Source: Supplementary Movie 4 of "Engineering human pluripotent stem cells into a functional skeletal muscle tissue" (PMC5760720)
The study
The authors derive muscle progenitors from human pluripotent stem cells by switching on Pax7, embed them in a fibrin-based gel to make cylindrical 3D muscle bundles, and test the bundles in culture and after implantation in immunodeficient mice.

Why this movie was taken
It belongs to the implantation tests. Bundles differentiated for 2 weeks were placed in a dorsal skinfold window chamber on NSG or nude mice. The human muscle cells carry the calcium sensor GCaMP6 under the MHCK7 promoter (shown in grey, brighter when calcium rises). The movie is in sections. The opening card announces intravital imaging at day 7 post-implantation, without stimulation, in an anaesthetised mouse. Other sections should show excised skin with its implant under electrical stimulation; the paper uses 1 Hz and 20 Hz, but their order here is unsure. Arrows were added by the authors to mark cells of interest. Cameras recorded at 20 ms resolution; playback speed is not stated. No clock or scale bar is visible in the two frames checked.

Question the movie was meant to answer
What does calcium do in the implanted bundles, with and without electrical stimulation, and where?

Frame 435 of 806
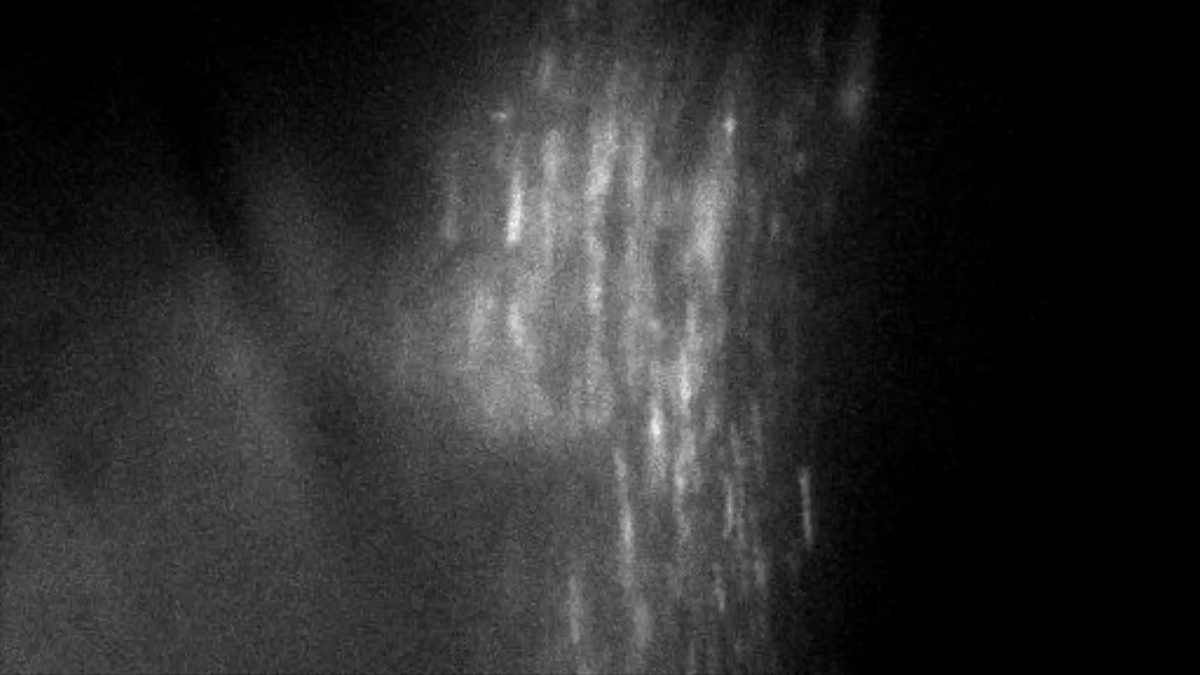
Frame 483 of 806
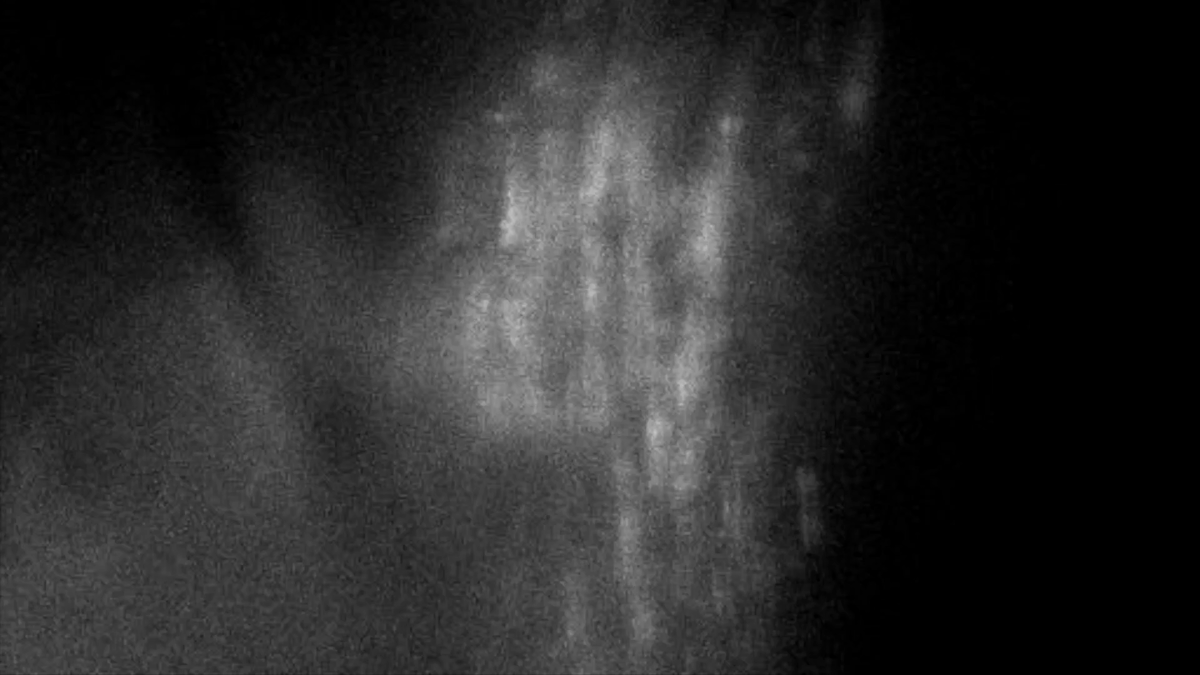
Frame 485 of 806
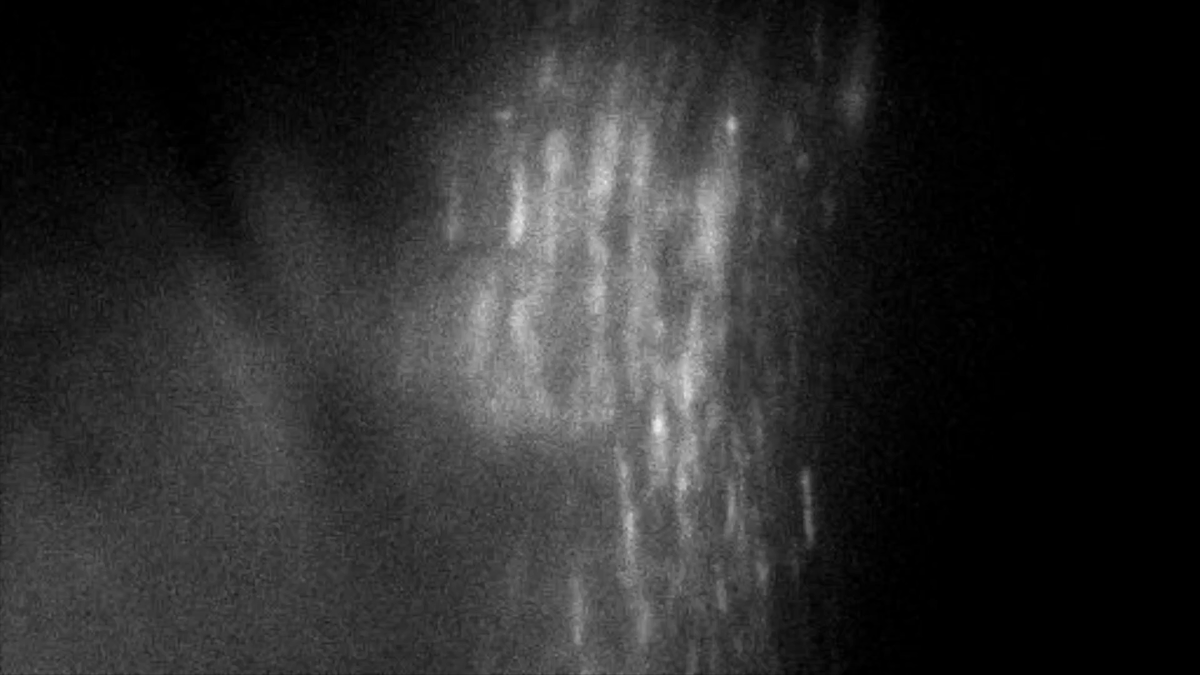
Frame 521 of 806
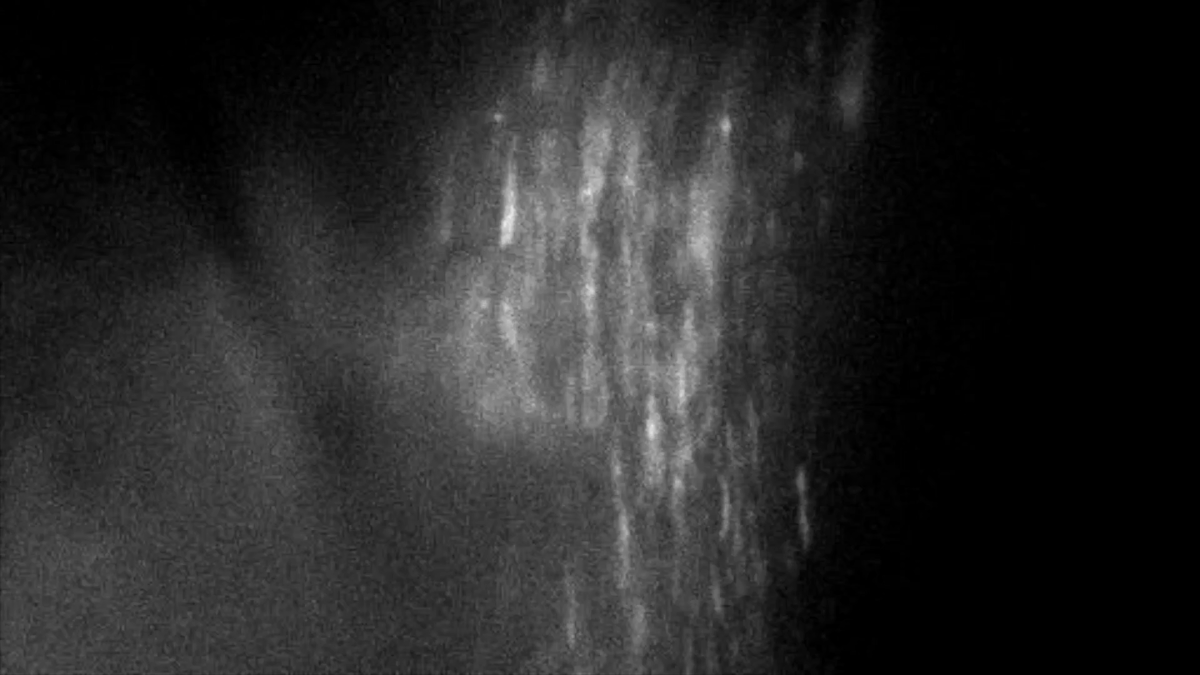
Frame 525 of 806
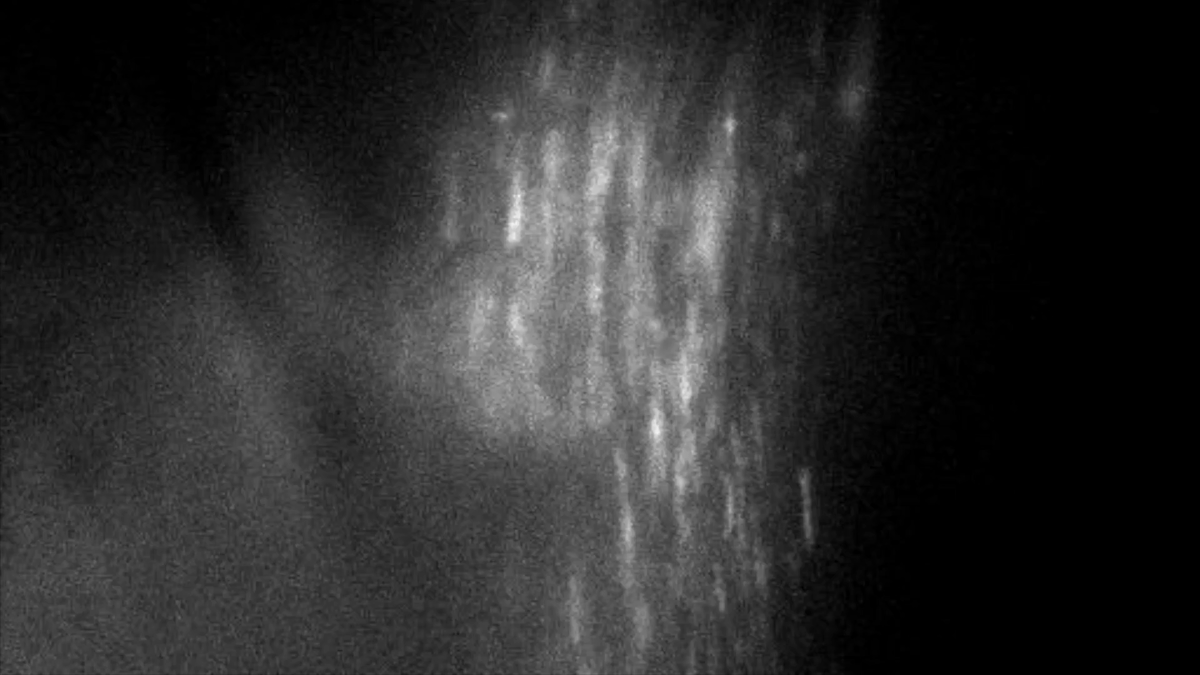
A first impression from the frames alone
The 'weak' 1 Hz responder may be a slow-clearing fibre that never returned to rest between pulses. Seen: late in the 1 Hz recoveries (frames 460, 521, 552, 597) this fibre looks broad and fairly bright. In the quiet period before the 20 Hz train (689-713) the same place is narrower and fainter. It lights strongly at 736-759 and still looks broad at 782-805, much as it did during 1 Hz. The short segment and lone edge fibre look alike in the two sections, which argues against a large change in display scaling. Inference: the 1 Hz clip may start partway through a train, with this fibre holding leftover calcium, so its small step per pulse (about 8% in the notes) sits on a raised baseline. The notes instead treated it as weakly excitable. Slow SERCA uptake, more calcium buffering or a slow-type fibre programme could cause this. A small focus or tilt difference between recordings is the main alternative.

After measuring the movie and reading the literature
One fibre's raised baseline is not slow clearing
One muscle fibre in one implanted bundle really is up to a quarter brighter at rest in the 1 Hz clip than before the 20 Hz train, but it clears calcium about as fast as its neighbours, so slow clearing between pulses does not explain it and a small local change in view might.

First, what is missing. The cause of the difference could not be tested: the recordings are display-scaled, short, of unknown order, and there is no focus series. Everything below concerns one fibre in one bundle.

The first reader noticed that a wide fibre looks broader and brighter between 1 Hz pulses than in the quiet period before the 20 Hz train, and proposed that it clears calcium slowly and never gets back to rest.

The sighting holds. The fibre rests at 141 grey levels in the 1 Hz clip and 121 before the train, although the tissue as a whole is about 4% dimmer in the 1 Hz clip. After correction the ratio peaks at 1.25, the only region above 1.16. Two stretches of the same clip never differ by more than 4%. None of 96 distant windows gains as much light. The 1 Hz section is a single two-pulse recording shown twice, so the later frames are repeats.

The explanation does not hold. To keep its excess, the fibre would need a time constant of about 108 movie frames. It falls with 11.5 frames between pulses, completes 96% of that fall halfway to the next pulse, and keeps 23% of its tetanic rise at the end. Its tetanic decay was the longest of ten regions when near-clipped frames were included, but is ordinary without them. Its step of 16 grey is within the 10-20 seen elsewhere, so it is not a weak responder in absolute terms. Movie 2 shows what real incomplete recovery looks like: the whole bundle's rest level rises after a pulse and keeps falling until the next.

What lifts the fibre is undecided. Extra net light and a flat level between pulses favour a steady difference in calcium. Against that, the pattern matches the calcium map no better than 11 of 96 other windows do, and this spot has both an unusual local shift (-1.6 px, lower than all 96) and an unusual loss of sharpness (lower than 95 of 96). The bright tip on the same line also dimmed. Those signs fit a local change in tilt or overlap, although a wide fibre that brightened could produce some of them. I put the two at about 40% and 45%.

The paper reports bundle averages and, in the figures and supplements listed, no single-fibre baseline. Slow clearance in human myotubes is known. This is a minor finding. A fixed-focus, unscaled recording with a long rest, then 1 Hz, would settle it.

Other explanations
Local change in tilt, depth or overlap, about 45%. For: in the target window the pattern shifted -1.6 px against a median of +0.2, lower than all 96 others; relative sharpness is 0.82, lower than 95 of 96; the weight of the blur term in the fit is 0.76, exceeded by 1 of 96. The bright tip on the same line dropped to 0.83, and the whole field moved about 2 px. Against: pure defocus should conserve light locally, and the blur map alone correlates poorly (r 0.07). A wide fibre that truly brightened would also lower sharpness and could pull the measured position, so these tests do not separate the two.
Slow-clearing fibre (first reader), about 10%. For: longest nominal tetanic tau of ten ROIs. Against: the kinetics above, and the tau becomes ordinary once near-clipped frames are dropped. A hidden multi-second component is not excluded, since both clips are short and a floor of +12 grey remains in the fit from 771 (other ROIs -2 to +17).
Display scaling or compression, about 5%. The global gain differs by ~4% only, and the offset is local.

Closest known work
PMC4545874 (opened, passages) is the nearest on mechanism: human myotubes clear calcium about six times more slowly than adult fibres (888 v 146 ms), with low SERCA. Same: slow clearance in immature human muscle. Differs: 2D cells and dye; no raised baseline with ordinary decay in one fibre in the passages read.
PMC4337710 (opened, passages) is the nearest on method: GCaMP6 in human bundles under 1 and 10 Hz; bundle-level amplitudes, no fibre baselines in the passages read.
PMC5760720 (source, opened): same bundle, averages only.
PMC11336985 (abstract only): calcium overload in dysferlin-deficient engineered muscle.
Left as new: only the offset itself, in one fibre, of undecided cause.

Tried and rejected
Tests that cannot be run here: unscaled recordings, a longer rest before 1 Hz, a focus series, fibre staining. Test run on request: 96 distant windows as controls. It supported the extra light but weakened the calcium reading (tail match not unique; shift and sharpness abnormal), so I lowered that from about 50% to 40%.
Global gain change: about 4%, and in the wrong direction. Whole-window tracking failed in the tetanus for 'left', 'mid' and 'low'; replaced by per-ROI search, where match quality at the peak was only 0.44-0.85, so peak values were used loosely. A 1.15 spot in Movie 1 came from frames including pulse onset; with rest frames the maximum is 1.06. Movie 2 shows true incomplete recovery: rest rises from 127 to 132-133 and is still falling, widely spread. Further literature searches gave no closer case.

